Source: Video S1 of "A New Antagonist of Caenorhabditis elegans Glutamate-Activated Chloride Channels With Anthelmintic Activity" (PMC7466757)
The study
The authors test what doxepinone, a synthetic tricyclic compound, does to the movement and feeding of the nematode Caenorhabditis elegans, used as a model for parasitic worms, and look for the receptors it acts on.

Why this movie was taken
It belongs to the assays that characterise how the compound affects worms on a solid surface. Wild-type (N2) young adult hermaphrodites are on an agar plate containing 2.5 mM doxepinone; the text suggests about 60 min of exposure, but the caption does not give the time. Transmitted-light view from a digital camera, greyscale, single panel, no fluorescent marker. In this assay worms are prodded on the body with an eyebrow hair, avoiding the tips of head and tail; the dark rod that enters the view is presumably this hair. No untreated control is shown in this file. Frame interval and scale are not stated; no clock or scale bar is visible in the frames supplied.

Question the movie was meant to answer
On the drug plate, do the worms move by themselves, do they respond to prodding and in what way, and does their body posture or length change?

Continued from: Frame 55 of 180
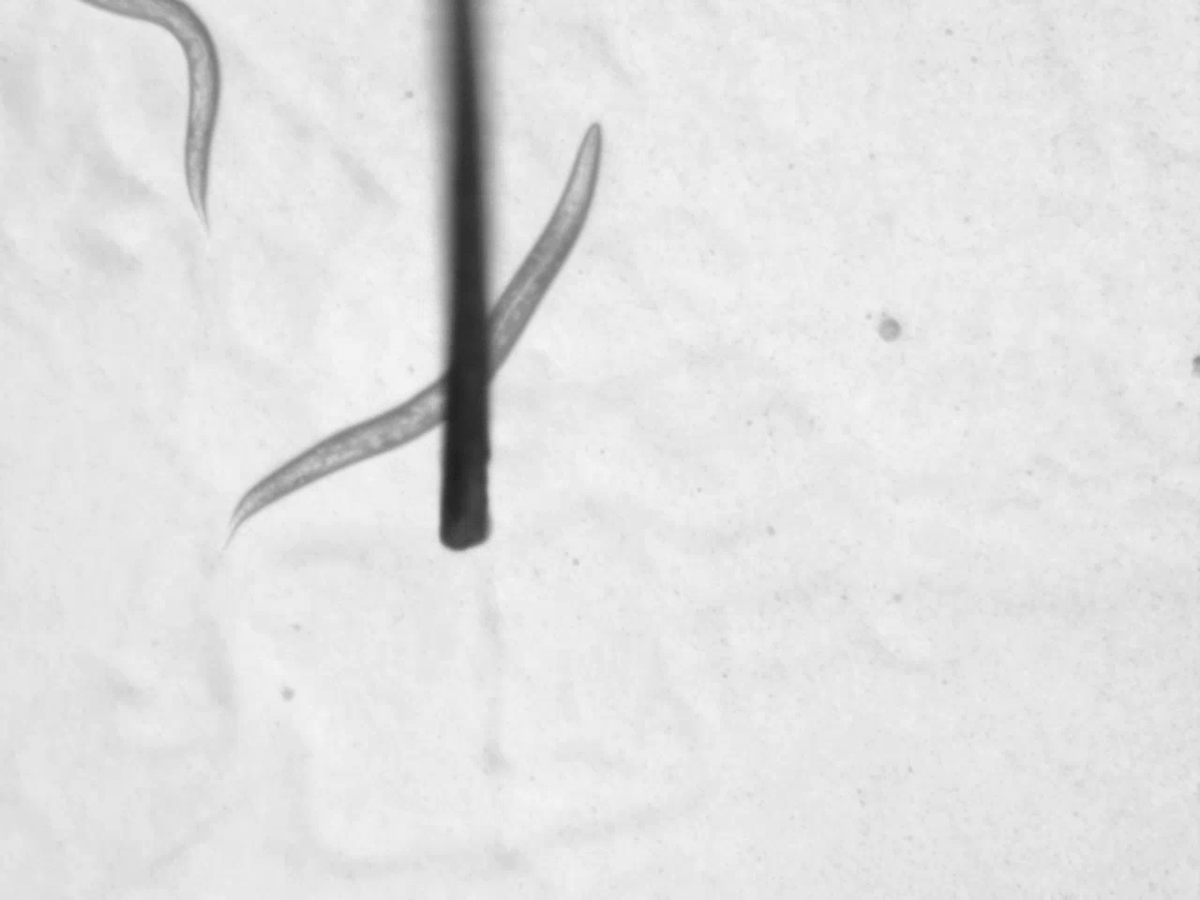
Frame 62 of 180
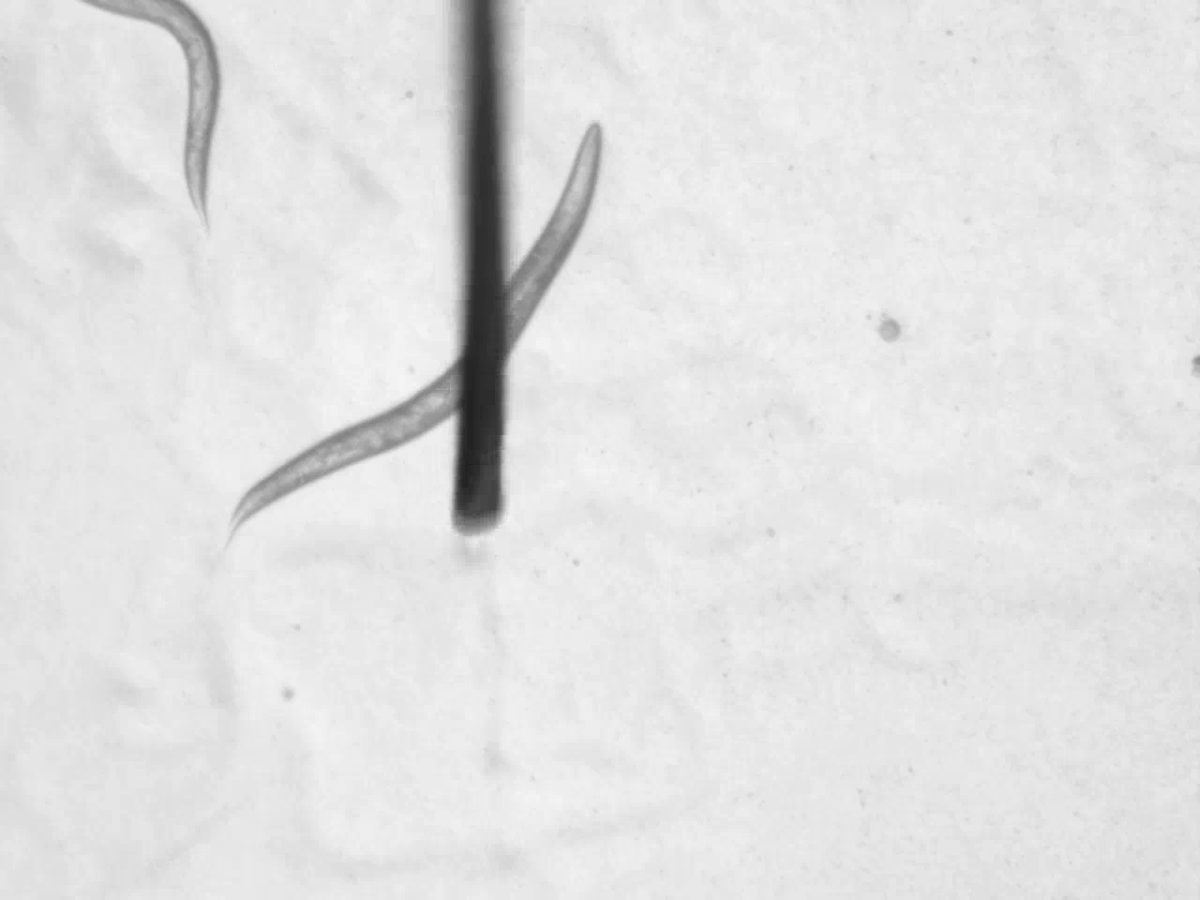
Neither worm starts a bend, head swing or twitch. The central worm keeps its nose and tail tip in place and the second worm holds its bend, so stillness now spans 62 frames without visible shortening or slackening.

The hair moves headward across the mid-body, edges slightly farther past the worm, then draws back abruptly in the last frame. Its end blurs, either because it is moving fast or because it is lifting off the agar. Even this quicker motion does not drag the worm. The tail-side mid-body it uncovers runs smoothly into the flank, again with no dent or local contraction.

In untreated worms, a rapid change in skin indentation is a better stimulus for touch receptor neurons than slow pressure, but speed matters only if the hair deforms the cuticle. No such deformation is visible, so this is probably still not a prod, and the absence of an escape does not yet show loss of touch sensation or muscle function.

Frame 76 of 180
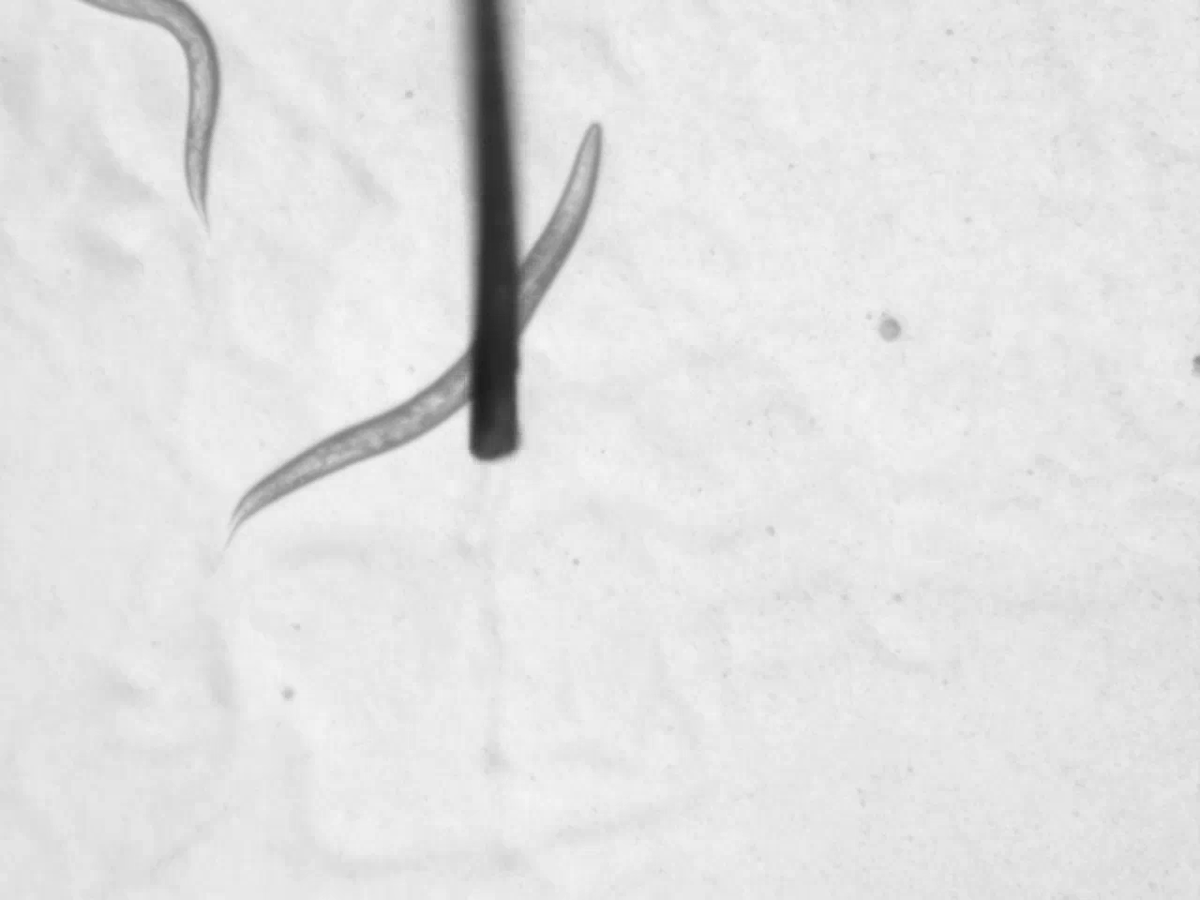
Neither worm starts moving, and muscle tone does not visibly change. The central worm keeps its nose, flank curves and tail tip in place, and the second worm holds its sharper bend. As the hair moves headward, it uncovers more of the tail-side mid-body, where the cuticle is smooth and no local contraction shows.

The hair withdraws in steps and its end now lies only one or two body widths beyond the mid-body flank. Its end blur at frame 62 is unchanged at frame 64, then clears, so motion or a repeated video frame is likelier than lifting; some apparent rests may add little real observation time.

If the tip next presses the flank, passive displacement must be separated from a response. A pushed body can kink and recoil elastically without neural input, whereas an active response should spread beyond the contact or outlast it. Touch sensation and the ability to contract remain untested.

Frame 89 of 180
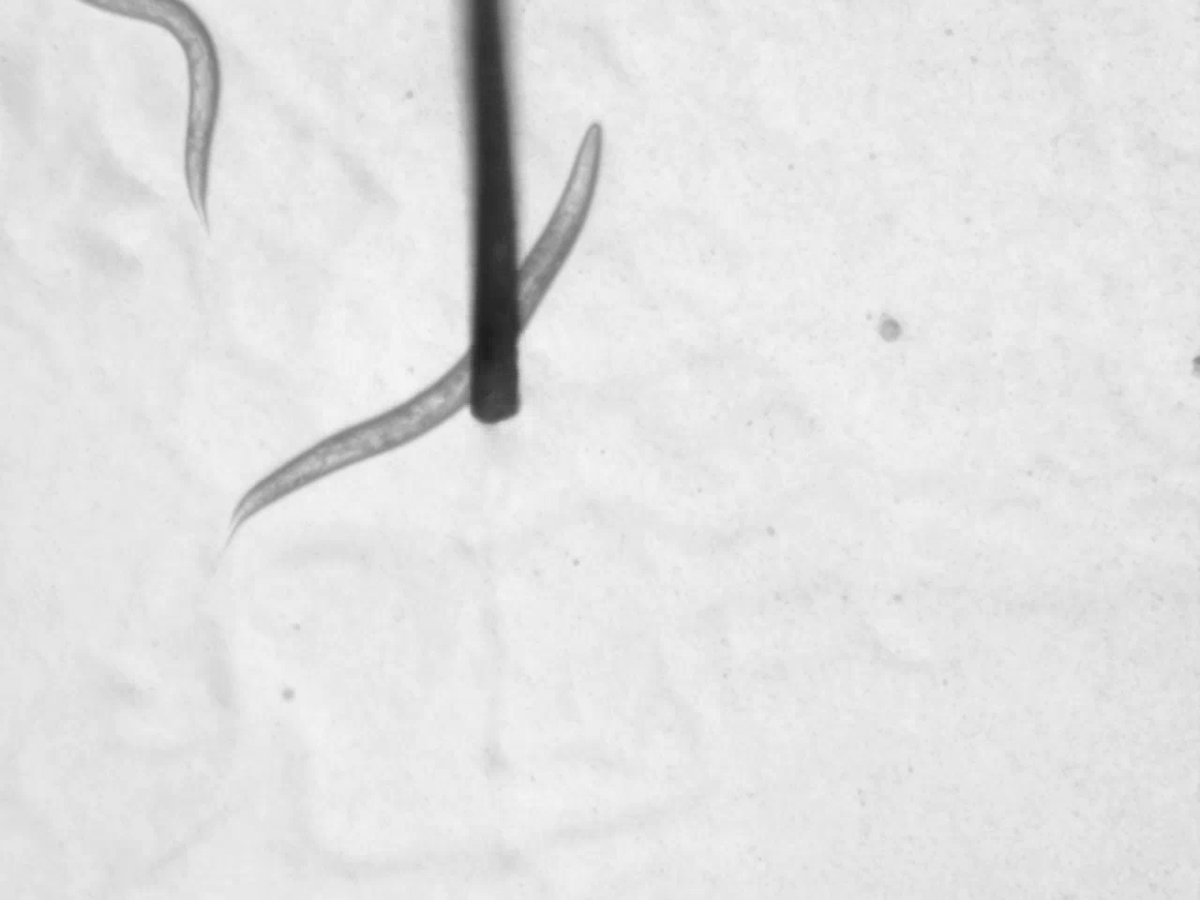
Neither worm begins a bend, head swing or twitch, so spontaneous motor output still looks quiet or held. The central worm keeps its nose, flank curves and tail in place, and the second worm keeps its bend. The mottled gut contents visible in the central worm's tail half also stay put, so that region is not shortening in a way that would shift the organs inside. In fed, untreated worms, a defecation cycle roughly every 45 seconds briefly squeezes the tail-end muscles. Its absence here means little, because this stretch may be much shorter than one cycle and feeding may be altered.

The hair withdraws in small steps across the mid-body, and its end now lies within about a body width of the flank. The worm is neither dragged nor dented, so the touch neurons have probably still not received a clear stimulus, and responsiveness remains untested.

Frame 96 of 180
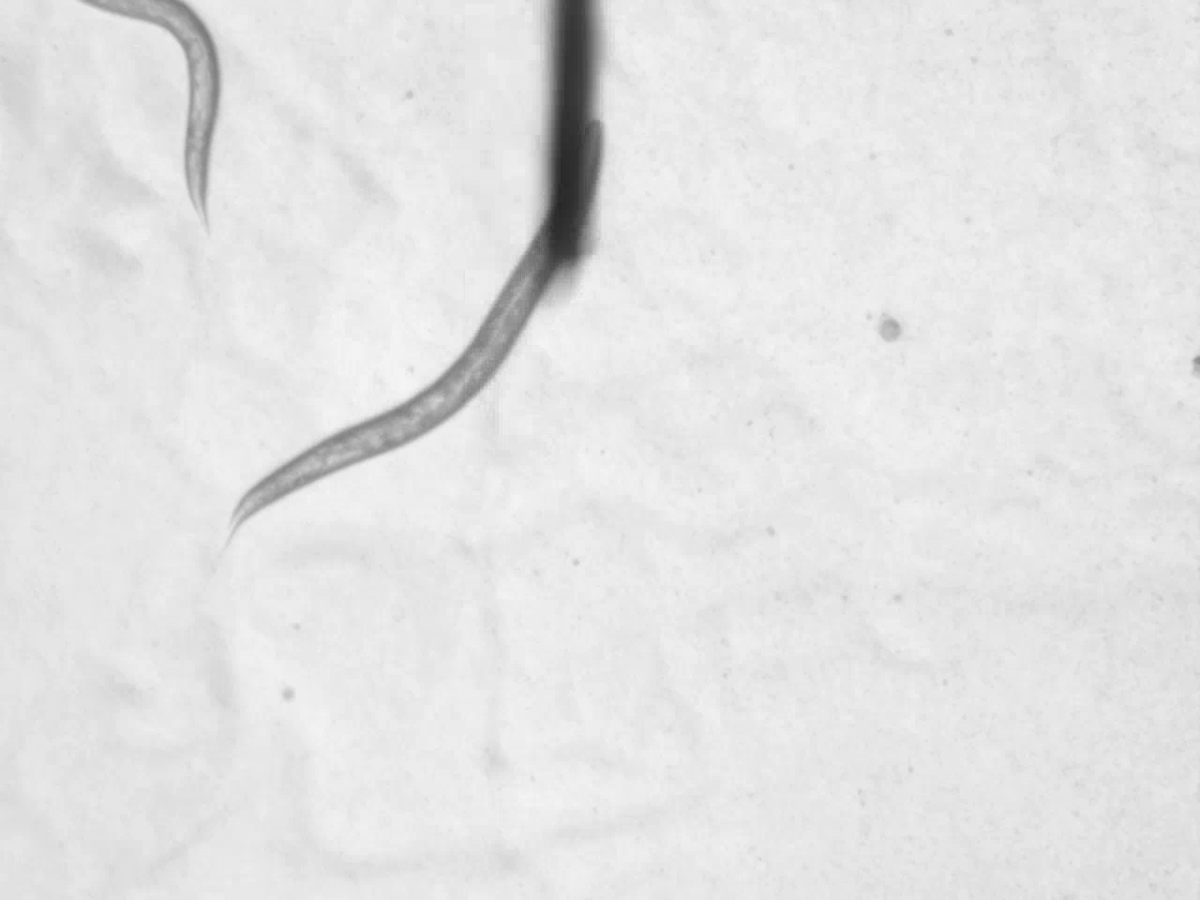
The hair now engages the central worm, probably dragging its front slightly, while the worm sends no bending wave of its own. At frame 93 the hair's end draws back across the mid-body and its outline blurs. At the same moment the front part of the body slides headward by about 0.3% of body length, although it had barely shifted through the earlier hair movements. The middle, the tail tip and the second worm stay put, so this is not a movement of the view. The timing and direction fit friction or the water film pulling the front along rather than a step the worm made itself.

The hair then sweeps headward to lie over the front part of the body. The uncovered mid-body forms one smooth, even curve with no lasting dent, kink or local contraction, so any pressing there was light or recovered quickly.

The hair now lies over the field of the ALM and AVM touch neurons, where a touch in an untreated worm would usually trigger backing. No backing is visible yet, but the stimulus has only just arrived and a large part of the head is still covered.

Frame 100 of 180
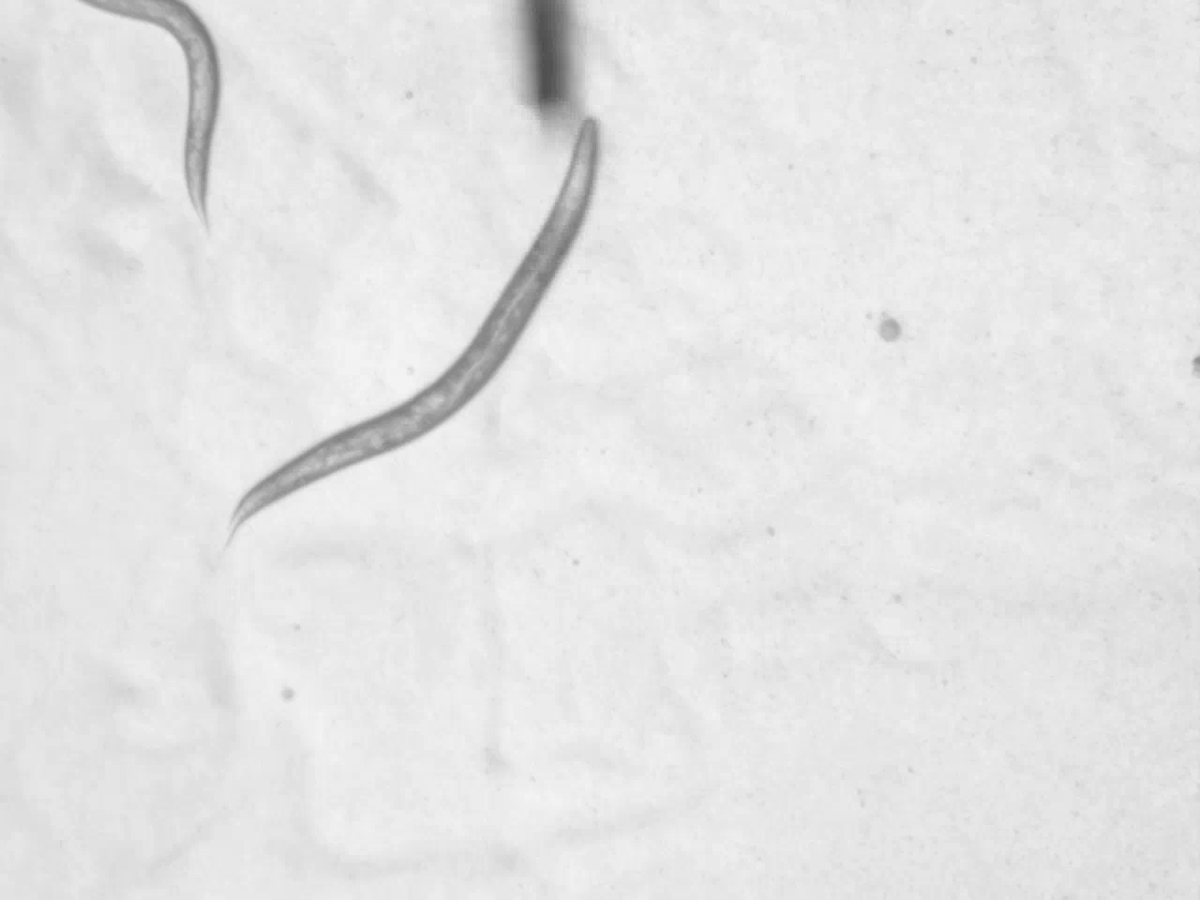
The central worm's front half is pulled a little by the departing hair, so the body has probably now been touched, yet neither backing nor a bending wave follows. Between frames 97 and 100 the hair pulls back past the nose and ends just beyond it, blurred and probably lifted. The nose ends up about 1% of body length from where it lay before the sweep, displaced headward and toward the side the hair left by. The mid-body and tail do not shift with it. A displacement limited to the region the hair passed over, in the direction it moved, looks like passive drag rather than a head swing.

The whole worm is exposed for the first time: one shallow S, smooth from blunt nose to fine tail, with no coil, kink or locally thickened muscle. The second worm keeps its bend.

An untreated worm touched on the front half usually backs away promptly. This worm has not done so by frame 100, although the strength of the touch is unknown and only a few new images separate it from the contact. Its clear outline now gives a baseline for judging whether the muscles respond.

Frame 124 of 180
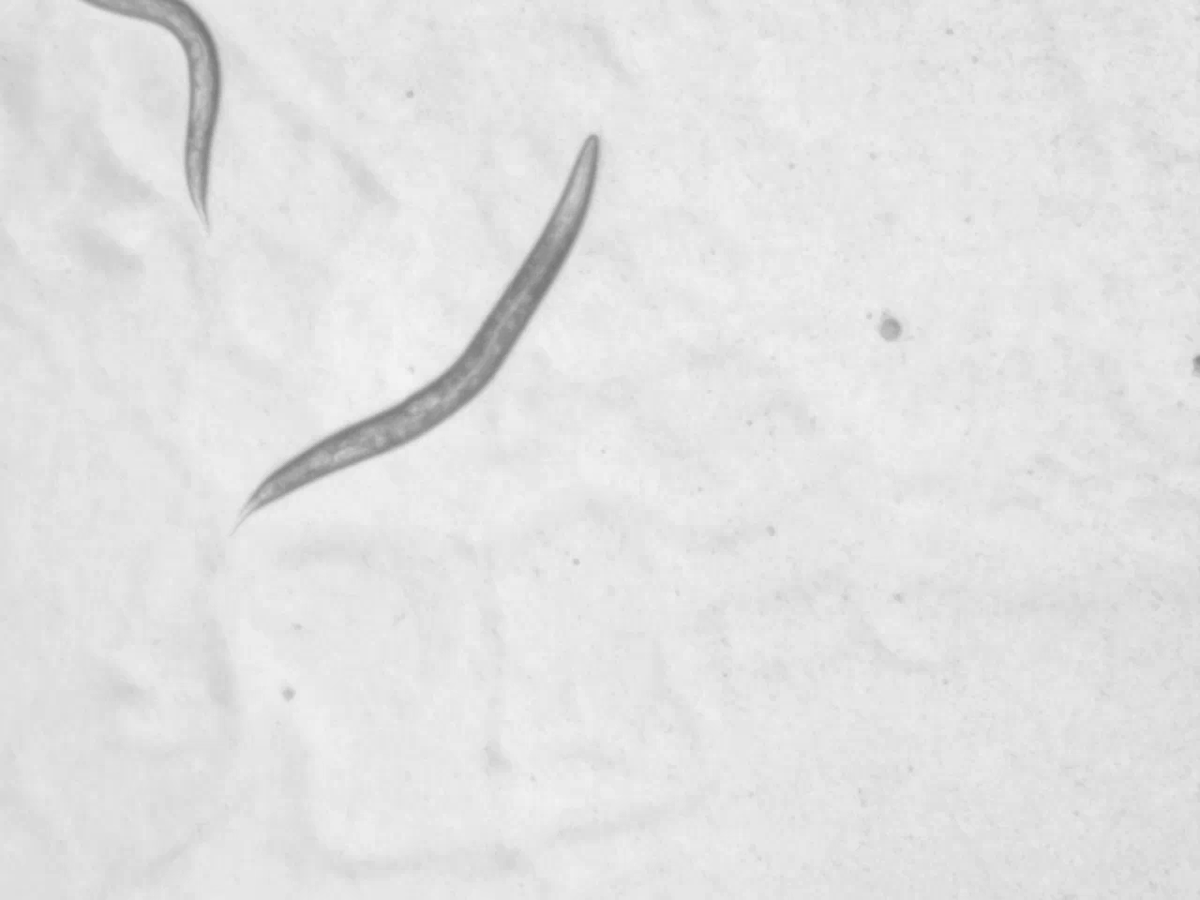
The central worm now contracts along its length without sending a bending wave, the first clear muscle activity in the movie. As the hair leaves, the head springs back slightly sideways by frame 106, the recoil expected after a pull. The worm then stays still until about frame 112. By frame 114 nose and tail tip are both drawing inward, and by frame 124 the body is about 6% shorter along its own midline. The middle of the body takes most of this and thickens slightly, while the head and tail are carried toward it almost unchanged. The overall curve does not sharpen, so this is true shortening, with dorsal and ventral muscles probably contracting together. The second worm stays still, which rules out a shift of the view.

The hair has left the view and the shortening is several times larger than the earlier drag, so elastic recoil alone cannot explain it. A delayed response to touch is the likeliest cause, although one event cannot exclude spontaneous contraction. A defecation contraction fits less well, because it normally starts in the posterior body-wall muscles.

The body wall can therefore still contract; what is missing is alternation. In other work, worms lacking the muscle GABA receptor shrink instead of backing when tapped on the head [PMC11296113], worms with an overactive muscle potassium channel contract and then relax like a rubber band [PMC3930498], and ivermectin-treated worms are stationary but still contract when prodded [PMC6901230]. Whether this worm re-extends will help separate these.

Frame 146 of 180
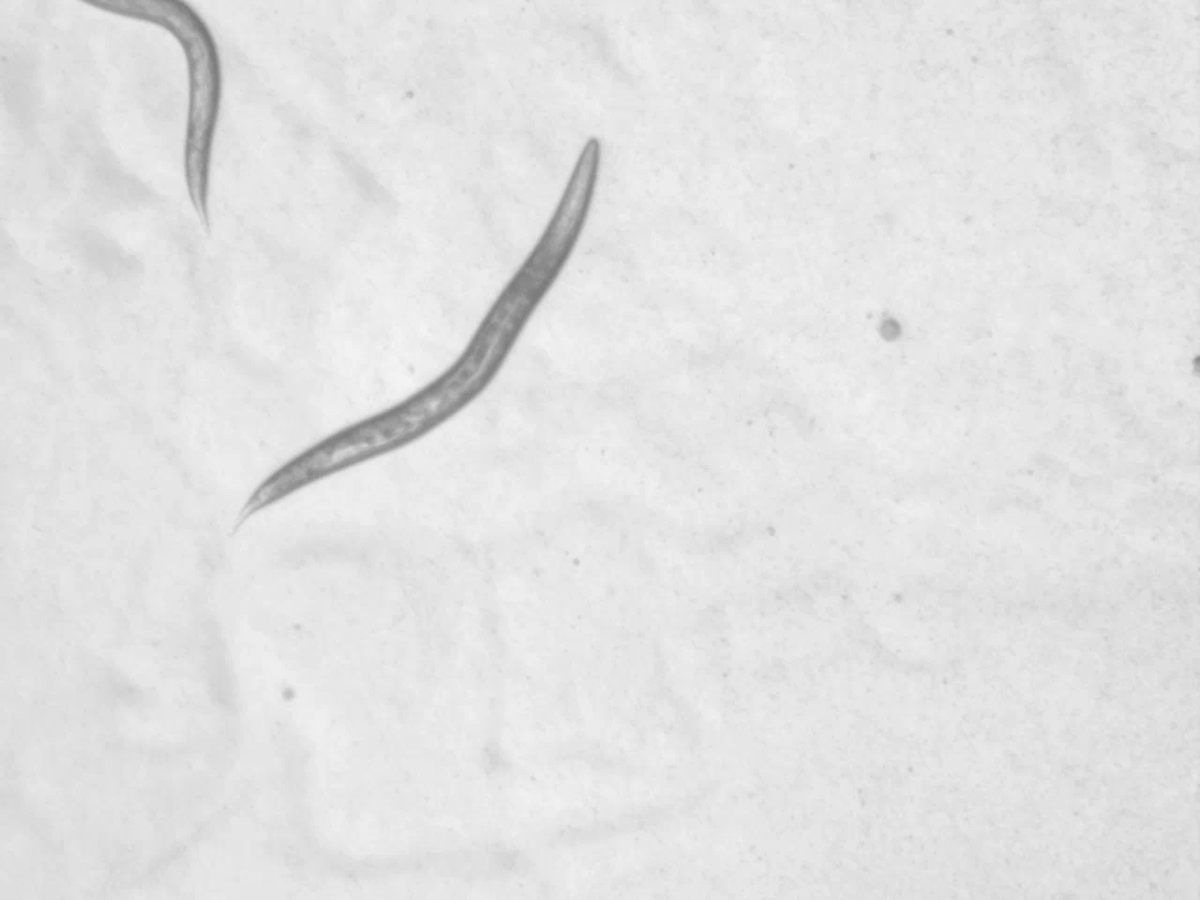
The central worm holds its shortened state instead of springing back. The nose creeps slightly farther toward the mid-body until about frame 140, when the body is about 7% shorter than before the contraction. The tail then gives back a few tenths of a percent of body length by frame 146. A faint extra bend appears behind the head, perhaps because dorsal and ventral muscles contract slightly unequally or because a shortening body buckles a little. It does not travel, so this is still not locomotion.

The gut changes too: by about frame 135 a pale strip, probably lumen or displaced contents, becomes clearer in the tail half and then persists. Body-wall contraction raises internal pressure and could shift the intestine, though slight rolling or refocusing could look similar.

The slow recovery argues against a quick rubber-band contraction and relaxation, and probably against a defecation contraction, although the time scale is unknown. Sustained tone without alternation could mean excess excitation or weak inhibition of muscle. It need not: ivermectin, which opens inhibitory glutamate-gated chloride channels, leaves worms unable to crawl yet able to contract when prodded [PMC6901230]. The contraction shows working muscle but cannot identify a receptor. The second worm stays still.

